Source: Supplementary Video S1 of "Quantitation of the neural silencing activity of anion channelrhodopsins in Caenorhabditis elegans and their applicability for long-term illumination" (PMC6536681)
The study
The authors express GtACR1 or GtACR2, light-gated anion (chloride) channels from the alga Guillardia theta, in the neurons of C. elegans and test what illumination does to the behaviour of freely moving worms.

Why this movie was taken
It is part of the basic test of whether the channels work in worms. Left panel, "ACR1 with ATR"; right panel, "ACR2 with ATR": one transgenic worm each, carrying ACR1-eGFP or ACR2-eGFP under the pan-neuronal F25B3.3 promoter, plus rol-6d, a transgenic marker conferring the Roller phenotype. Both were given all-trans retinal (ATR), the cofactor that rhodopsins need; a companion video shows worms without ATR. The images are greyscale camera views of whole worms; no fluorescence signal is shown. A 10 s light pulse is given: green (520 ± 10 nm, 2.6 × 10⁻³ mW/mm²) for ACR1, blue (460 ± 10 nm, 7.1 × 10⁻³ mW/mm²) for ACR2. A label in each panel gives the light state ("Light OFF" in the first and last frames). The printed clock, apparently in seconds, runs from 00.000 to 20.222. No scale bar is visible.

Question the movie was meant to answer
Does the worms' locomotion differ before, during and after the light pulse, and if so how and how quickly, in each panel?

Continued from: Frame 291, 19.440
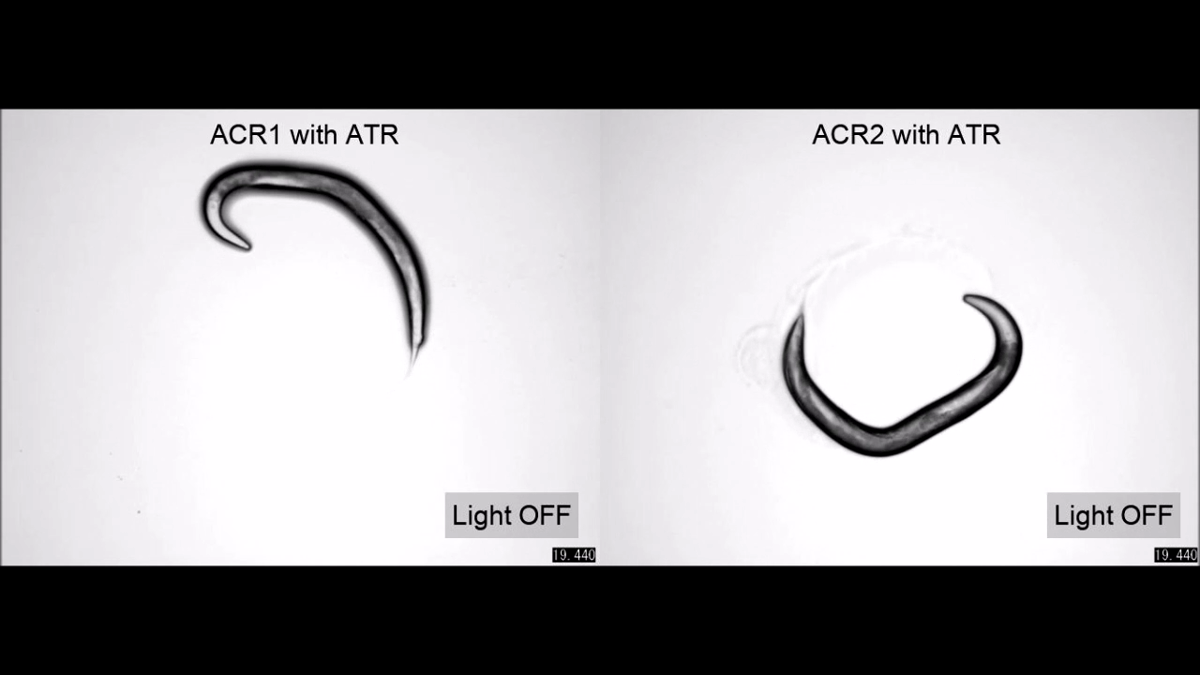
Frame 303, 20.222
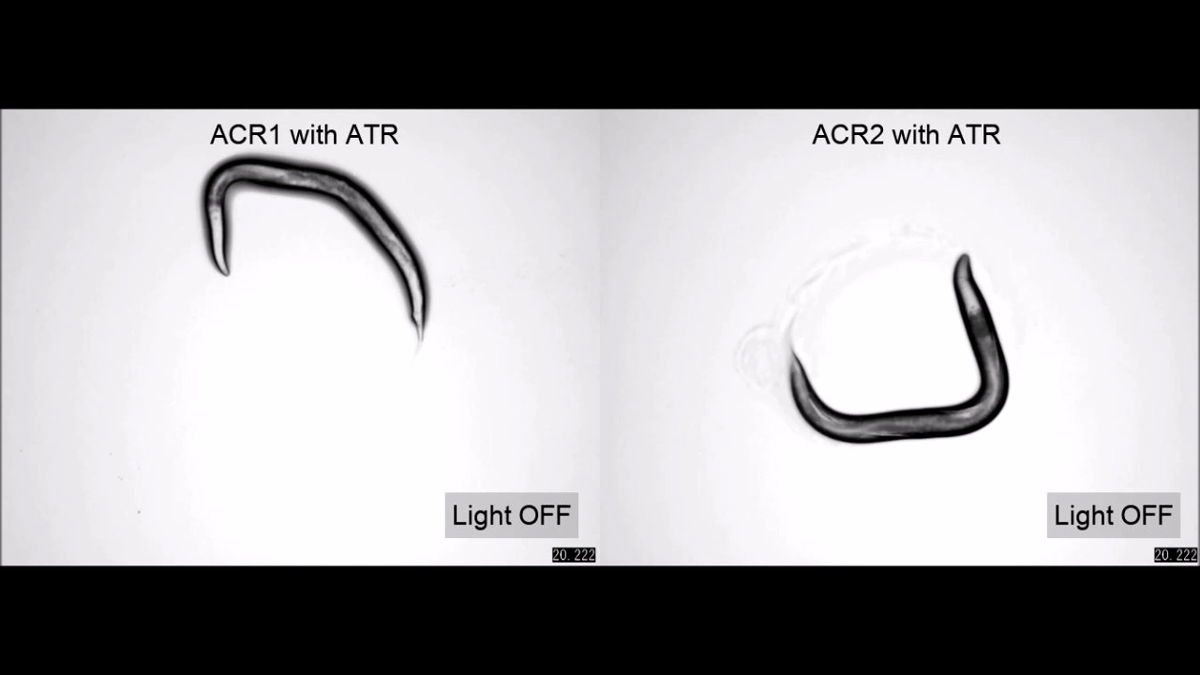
About 4.6 s after light-off, both motor circuits are still driving full waves and both worms are crawling forward, so recovery is sustained. The ACR2 worm opens its head slightly, re-tightens the curl by 19.8 s, then swings outward by 20.1 s. That is 1.5 to 1.8 s after its previous outward swing, so the longer pre-pulse head pattern has returned as well as the 1 s cycle. Its anterior bend moves rearward, the mid-body bend runs into the posterior, and the tail advances by about 9% of body length. The ACR1 worm releases its hook, turning its nose tip outward by 19.7 s, hooks it inward again by 19.9 s and has turned the tip outward once more at the end, while the previous bend passes through mid-body and the tail advances by about 5%.

Each circuit thus worked before light, lost most of its output within about half a second of illumination and nearly all within 1 s, moved its head within 0.3 s of darkness, slipped briefly backward and resumed forward waves over the next 1 to 3 s. Reversible chloride inhibition of neurons probably explains this. Worms without ATR crawl through the same pulse in the companion video, so light alone is an unlikely cause, but single worms cannot rank the channels.

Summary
Head and nerve-cord motor neurons drive body-wall muscle, and bends travel from head to tail. Before light, both circuits ran rhythmically, with body bends about every 0.75 s in the ACR1 worm and 0.9 s in the ACR2 worm, whose head swung fully outward on roughly every second bend. Both worms crawled along curved paths, as expected for Rollers: by 5.0 s the tails had advanced by about a quarter (ACR1) and a third (ACR2) of a body length, with much slip.

The label switched on at about 5.5 s, but the illumination changed only between 5.6 and 5.7 s. Movement fell to about a quarter within the next 0.4 s and almost ceased by 6.6 s. Both bodies lengthened by about 4 to 5% and stayed long and still until light-off at 15.6 to 15.75 s, probably because chloride conductance hyperpolarized or shunted the neurons and let muscle relax. Within 0.2 to 0.3 s of light-off the heads moved, and within about 0.5 s the bodies shortened again. Each worm then slipped briefly backward, its bends shifting headward. Forward waves returned through the ACR2 body by about 17 s and reached the ACR1 posterior by about 18.3 s.

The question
Yes, locomotion differs: both worms crawl before light, stop within about 1 s of illumination, stay stopped for the remaining 9 s or so, and recover afterwards. Heads restart within 0.3 s of light-off; forward crawling returns over 1 to 3 s. Key evidence is the displacement from 0 to 5.0 s, the nearly fixed, lengthened bodies from about 6.6 to 15.6 s, and the new bends and advancing tails from 17.2 to 20.2 s. In the companion video, one worm of each line without ATR keeps crawling through the same pulse, so the stop needs the cofactor and light alone is an unlikely cause. The movie does not record neuronal chloride or voltage, and one worm per channel, under different light, cannot rank ACR1 against ACR2.

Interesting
First, the worms lengthened while silent. Lengthening implies that body-wall muscle lost tone, rather than freezing in contraction; stimulating GABA motor neurons lengthens worms by about 4% (PMC6736843). Yet the bodies stayed curved, and the ACR2 worm's mid-body bend slowly tightened as its neighbours opened. Cuticle elasticity, Roller twist and drag could hold these curves, or some tone may remain. I am confident of the lengthening, not of what holds the bends. Non-Roller worms and muscle calcium imaging during light would help.

Second, both worms moved backward before resuming forward crawling, the ACR2 worm at 16.2 to 16.4 s and the ACR1 worm at 16.4 to 16.7 s. The ACR2 worm then crawled at about 13% of its length per second for 1.5 s, against 8% before light; the ACR1 worm was slower than before until about 18.6 s. GtACR-expressing zebrafish also move more at light-off (PMC5670698), so rebound excitation is possible, but so is an ordinary reversal command. I am confident of the backward slips, not of their cause. Many more animals, and silencing A-type neurons, which reverse crawling needs (PMC5780042), would test it.

Third, heads bent before bodies, most clearly in the ACR1 worm. B-type neurons may wait for stretch feedback from the bend ahead, but worms have several rhythm generators along the cord (PMC5780042), and the ACR2 worm formed a posterior bend before any wave from the head arrived. Silencing only head or only B-type neurons, or restraining the anterior body during recovery, would separate these.

